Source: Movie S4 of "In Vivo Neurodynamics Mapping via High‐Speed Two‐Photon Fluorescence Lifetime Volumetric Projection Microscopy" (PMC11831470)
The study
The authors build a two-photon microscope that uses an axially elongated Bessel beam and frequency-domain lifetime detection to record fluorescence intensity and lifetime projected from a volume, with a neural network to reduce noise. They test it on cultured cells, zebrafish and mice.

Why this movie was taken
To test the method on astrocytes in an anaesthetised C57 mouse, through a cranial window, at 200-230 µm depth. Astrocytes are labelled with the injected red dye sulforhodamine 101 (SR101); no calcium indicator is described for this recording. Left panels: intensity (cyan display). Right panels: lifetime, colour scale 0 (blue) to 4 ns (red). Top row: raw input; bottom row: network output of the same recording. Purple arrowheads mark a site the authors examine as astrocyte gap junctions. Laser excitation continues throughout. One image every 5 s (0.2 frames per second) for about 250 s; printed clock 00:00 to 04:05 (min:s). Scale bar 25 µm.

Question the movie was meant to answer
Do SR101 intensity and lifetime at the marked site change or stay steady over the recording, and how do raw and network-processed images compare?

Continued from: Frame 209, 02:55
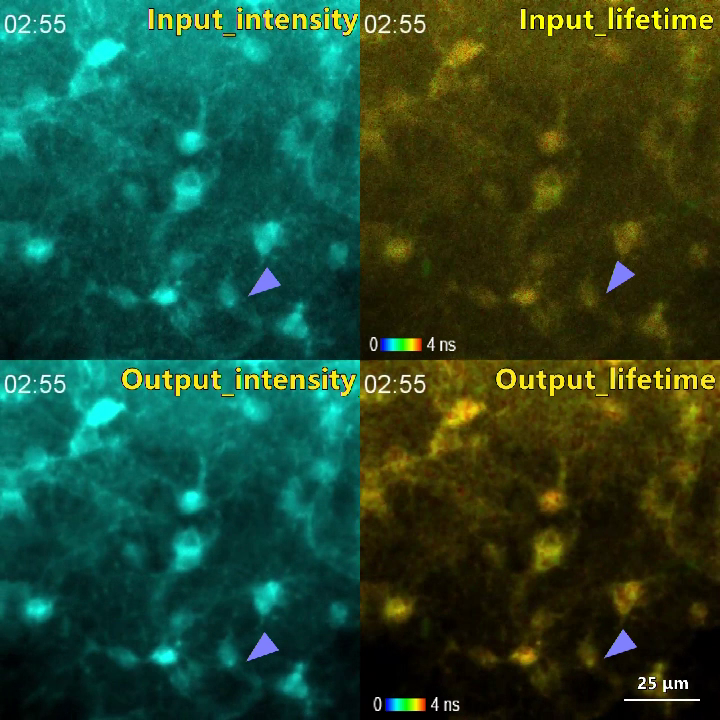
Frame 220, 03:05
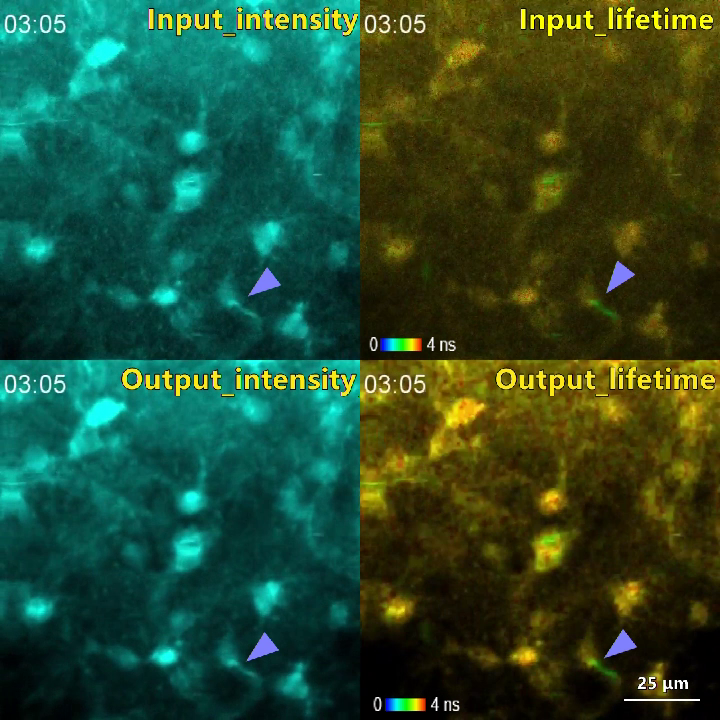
The marked site shows another clear event. Between 03:00 and 03:05 a thin, curved signal about 10 µm long appears, running from the lower edge of the weakly stained cell toward the astrocyte beyond, but stopping short of it. The strip there is about a quarter brighter than before, and the signal reads near 2.5 ns against about 3.2 ns, in raw and processed data. It joins the places where two of the 00:15 spots lay and follows the edge of the same dark, dye-free area, with a second faint dash on that area's opposite side. This repeat along one curved path makes a fixed structure likely, such as a capillary bending round an unstained neuron, or a fine process. SR101 moving through coupled processes could brighten it, but would not by itself explain the shorter lifetime. One frame cannot establish gap-junction transfer.

The rounded cell's upper part regains short-lifetime stripes, as at 01:30, so that site is recurrent and a small vessel there becomes more plausible. Dashes beside the leftmost upper cells at 03:00 have weakened by 03:05. The other somata keep their dye; the field-wide brightening in processed lifetime lacks a raw match, so it is probably processing.

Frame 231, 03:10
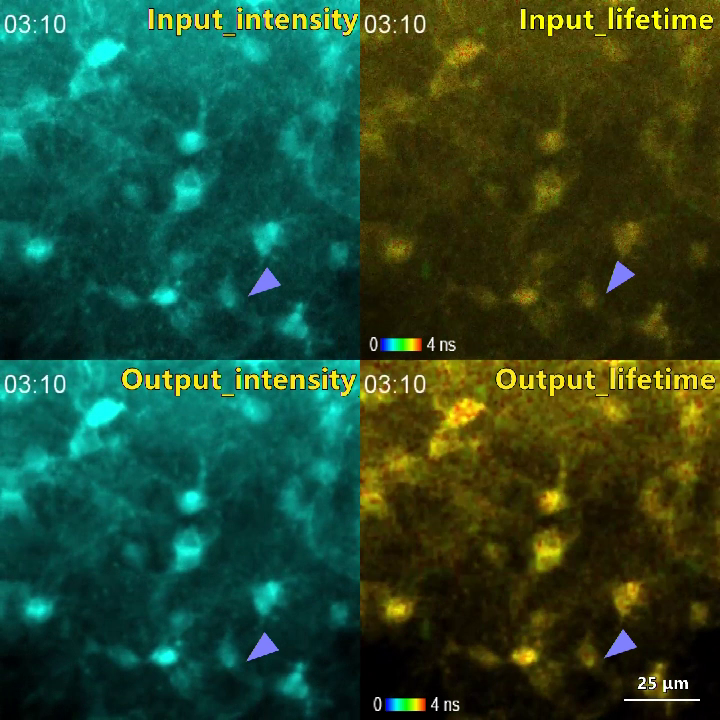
The curved signal at the marked site is gone by 03:10, and the weakly stained cell is back to its usual faint intensity and longer lifetime. The astrocyte beyond it has not brightened, so this looks like a passing event rather than lasting SR101 transfer through gap junctions, although a small amount of dye diluted into a large soma could go unnoticed. Tissue motion is a poor explanation because the neighbouring somata hold their positions. Fluorescent material briefly occupying a fine capillary, such as a slow or deformed blood cell, fits the curved shape, short lifetime and rapid loss, but a brief change within an astrocytic process remains possible.

The rounded cell loses its short-lifetime stripes in the same interval and regains its dim centre above the bright band, as it did after 01:30. This again suggests something passing over or through it, not a change in its dye load. The dashes near the leftmost upper cells and the curved process also clear, while the astrocytes keep their SR101.

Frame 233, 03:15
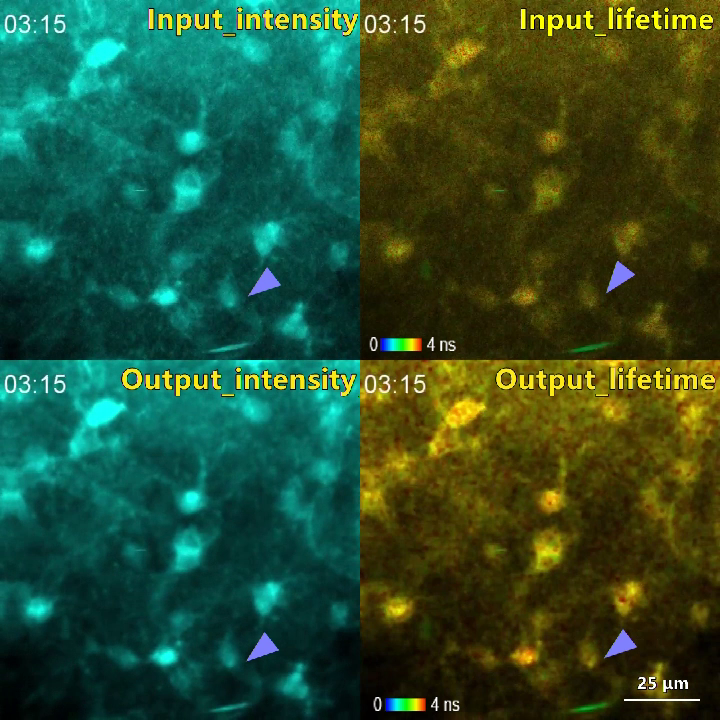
The astrocytes keep their SR101 load and layout, but a larger short-lifetime object appears in the tissue below the marked site. It is tapered and slightly tilted, about 14 µm long, bright in intensity and clearly shorter in lifetime in both raw and processed data, and was absent five seconds earlier. It lies along the lower edge of the same dark, dye-free area that the 00:15 spots and the 03:05 signal bordered, and neither nearby soma gains or loses dye, so junctional transfer is a poor explanation.

Its thickness and taper suit an object moving slowly enough to span several scan lines, favouring real material over a glitch, and its place suits a capillary curving round this area. Red cells are not an easy fit: in other work they cast dark shadows in line scans of labelled vessels (PMC6610068), and their own two-photon fluorescence decays in about 0.1 ns (PMC5430894), far faster than this signal. A dye-carrying or autofluorescent white cell is a guess.

A thin dash also returns on the small dim soma beside the rounded cell, where dashes appeared around 01:15 and 02:05. At the marked site, intensity holds and the slightly shorter processed lifetime is within its usual fluctuation.

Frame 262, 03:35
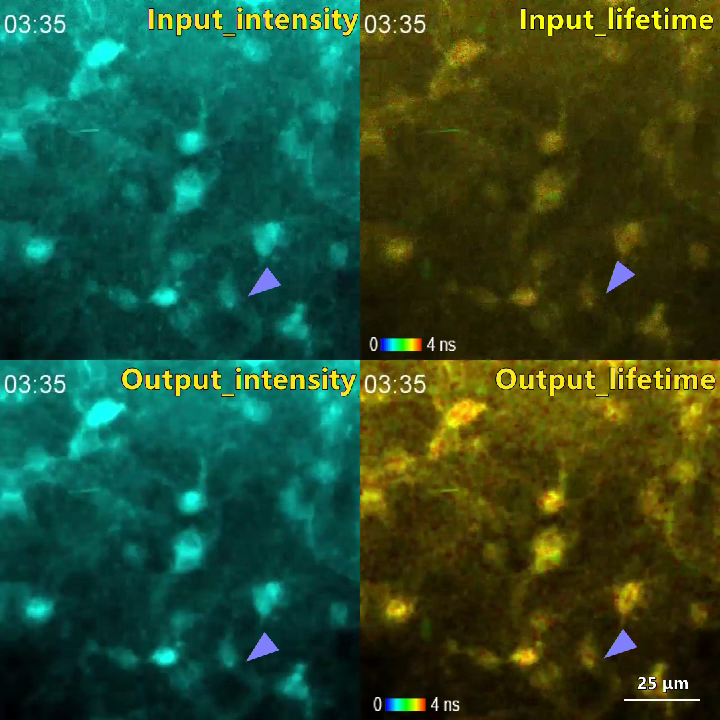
The astrocytes keep their SR101 layout while the tapered object below the marked site clears by 03:20, leaving no visible trace in the cells around it. Such a quick, complete loss fits material passing through better than dye delivered into an astrocyte. The dash on the small dim soma clears with it.

Others follow, mostly at sites visited before: a small one at 03:20 in the tissue beside the row of somata above the curved process; a patch at 03:25 below the bright cell near the marked site, as at 00:25, 01:35 and 01:55; and dashes at 03:30 near the curved process and above the uppermost astrocyte. At 03:35 one lies in the haze between the upper-left cells and the small round soma; it is fainter and shorter in the processed images, so the network again trims brief signals. Repeated return to a few places favours fixed paths, perhaps capillaries, over random glitches.

The rounded cell and the process below it keep their outlines.

At the marked site, intensity holds and lifetime stays within its usual mottling, so the 03:05 event has left no lasting change.

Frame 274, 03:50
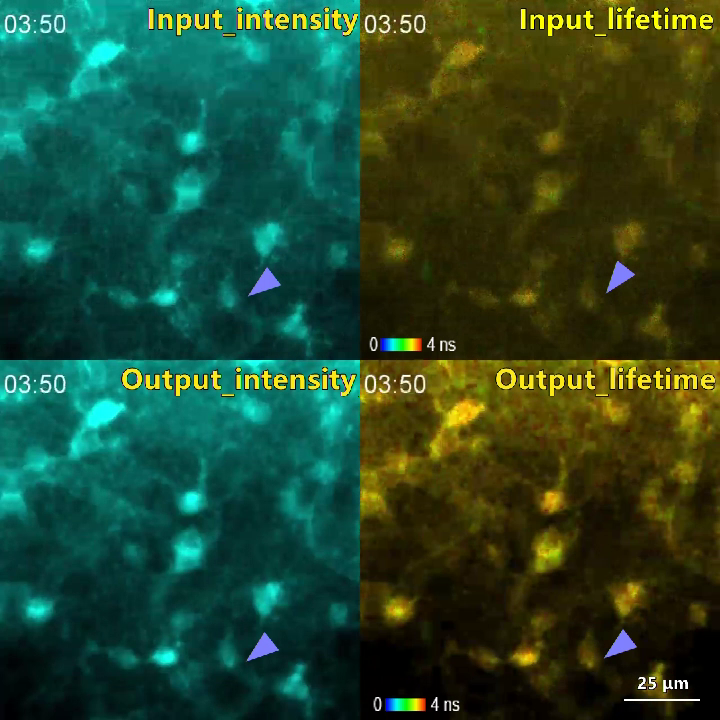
The astrocytes stay quiet over these 15 seconds, keeping their SR101 layout with no sign of dye passing between them. The dash in the upper-left haze is gone by 03:40, and no comparably clear transient replaces it.

The haze between cells darkens sharply in the processed lifetime image at 03:40 and partly recovers by 03:50, but the raw lifetime image shows no matching step, so this is processing rather than a tissue response. The fleck below the leftmost astrocyte is lost in that processed darkness yet still faintly visible in the raw data, so the fixed source has not gone.

The rounded cell keeps its dim centre and flat bright band, and reads about 0.15 ns shorter in lifetime than the small soma above it. Because this contrast outlasts the background swing and appears in raw data, it probably reflects a real local difference, from dye environment or mixed fluorescence.

At the marked site, lifetime shows no lasting shift and intensity follows the rest of the field, again leaving no after-effect of the 03:05 event.

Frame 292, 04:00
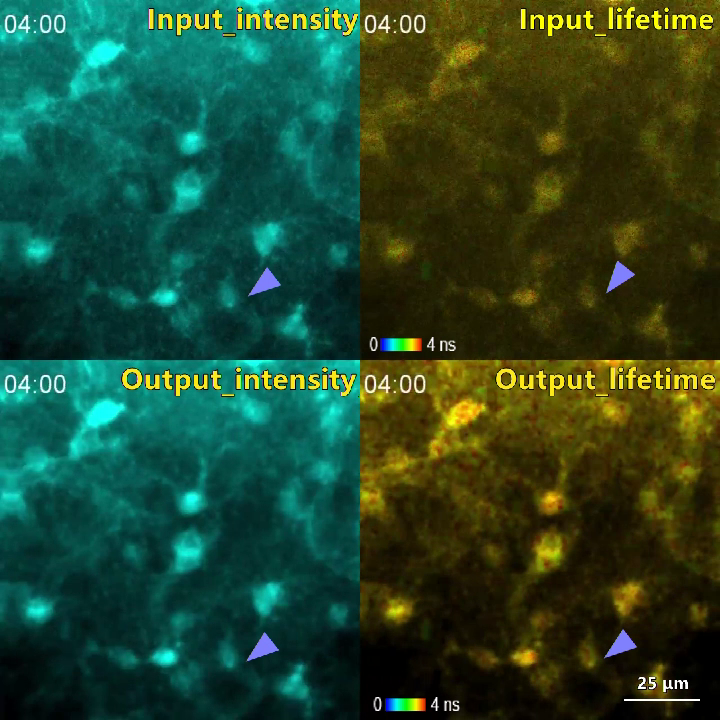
The astrocytes keep their layout near the end of the recording, but the SR101 signal has slowly weakened: by now somata and haze are both about a tenth dimmer than in the first minute, in raw and processed images. The fall is similar in every cell, so it is not transfer from one cell to another. Mild bleaching under almost four minutes of excitation would fit; a slow loss of focus or excitation could do the same, and display intensity cannot give absolute dye content.

One short-lifetime dash appears at 03:55 on a faint soma above the curved process, in raw and processed data, and is gone by 04:00 without altering that cell's dye signal. It lies in the row of somata where dashes came at 00:50 and 02:20, and its source remains unknown.

The curved process and the rounded cell keep their outlines. A soma beside the curved process reads slightly shorter in processed lifetime, but the raw change is too weak to show a new dye environment.

At the marked site, intensity has fallen with the rest of the field and lifetime stays within earlier fluctuations. This argues against a large local dye shift, but still cannot tell whether the junctions are open.

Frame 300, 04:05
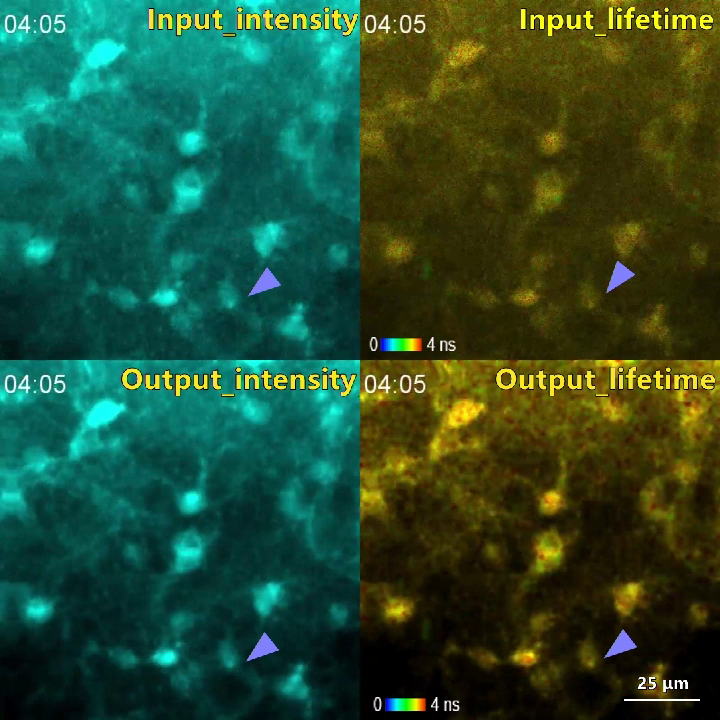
The astrocytes end the recording with their layout intact and no visible transfer between cells, although their SR101 signal in the processed images is about a tenth lower than in the first minute. The raw image appears to recover at 04:05, but it gains the same amount of signal everywhere, in somata, haze and the darkest corners alike, and the processed image does not. Dye leaking from cells would not brighten the cells too, and renewed dye would not be so uniform, so an added background or image scaling is likelier.

The rounded cell keeps a dim centre ringed by dye above a flat bright band. No clear new dash appears, and the fleck below the leftmost astrocyte persists, still consistent with a fixed source.

At the marked site, lifetime finishes near baseline and intensity has declined only with the field, so the 00:15 and 03:05 events left no lasting change. Overall, dye environment there was steady apart from brief transients of unknown source. Whether the candidate junction is open remains untested: that would need a dye imbalance, such as local bleaching, or a junction blocker.

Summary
Astrocytes, and perhaps some oligodendrocytes, in the upper cortex of an anaesthetised mouse hold SR101. In other work, OATP1C1 takes up the dye and gap junctions spread it between glia (PMC5328990). Intensity here mostly follows dye content, and lifetime mostly the dye's surroundings. From 00:00 to 04:05 the network keeps its layout, drifting only about 1 µm, with no visible transfer between cells. Signal falls slowly by about a tenth in somata and haze alike, which fits mild bleaching or a loss of focus or excitation. Short-lifetime signals interrupt this, most seen in a single image: spots at the marked site (00:15), stripes on the rounded cell (01:30, 03:05), a curved signal at the marked site (03:05), a tapered object below it (03:15), and parallel dashes. They cluster at a few repeated sites and leave no lasting change in nearby somata. Material moving in capillaries is the likeliest guess; scan or detection glitches remain possible for some dashes.

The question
The movie answers this partly. At the marked site, lifetime is steady and intensity only follows the slow field-wide decline, except for brief events at 00:15 and 03:05, each gone in the next image. The authors' caption says the arrowheads denote opening and closing of gap junctions. These two events do not establish that: lifetime drops to about 2.3-2.5 ns from about 3.2, neighbouring somata neither gain nor lose dye, and similar signals occur elsewhere. Processing makes somata and processes clearer and keeps the larger transients, but it trims faint dashes (02:00, 03:35), carries the 00:25 streak into 00:30, and adds field-wide lifetime swings without a raw match (00:05, and 03:05-03:35 ending at 03:40). Raw brightness jumps together across the field (00:55, 02:15, 04:05), so single-image intensity changes need care. Junctions are unresolved, and equal exchange causes no net change, so steadiness cannot show whether they are open.

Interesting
First, the events at 00:15, 03:05 and 03:15 all lie around one dark, dye-free area 12-15 µm across, probably an unstained neuron, as if following a capillary that bends round it. I am fairly sure the shared path is real, because raw and processed data agree, but unsure what moves along it. Faster imaging with a plasma dye of another colour would test the vessel idea; connexin blockade would test whether coupling contributes.

Second, the dashes also return to fixed places: the curved process and the somata above it, a line beside the process leaving the rounded cell, and a patch below the bright cell near the marked site (00:25, 01:35, 01:55, 03:25). They lie closer together than random positions would. Vessel labelling would show whether these are capillaries.

Third, the rounded cell reads about 0.15 ns shorter than the small soma above it in nearly every image, raw and processed, and a few fixed spots are shorter still, including the fleck below the leftmost astrocyte (about 2.9 ns), present from the first image. I am confident of these contrasts, not of their cause: dye environment, autofluorescent deposits, or an endfoot-wrapped vessel. Spectral, depth-resolved lifetime imaging and unstained controls would separate these.

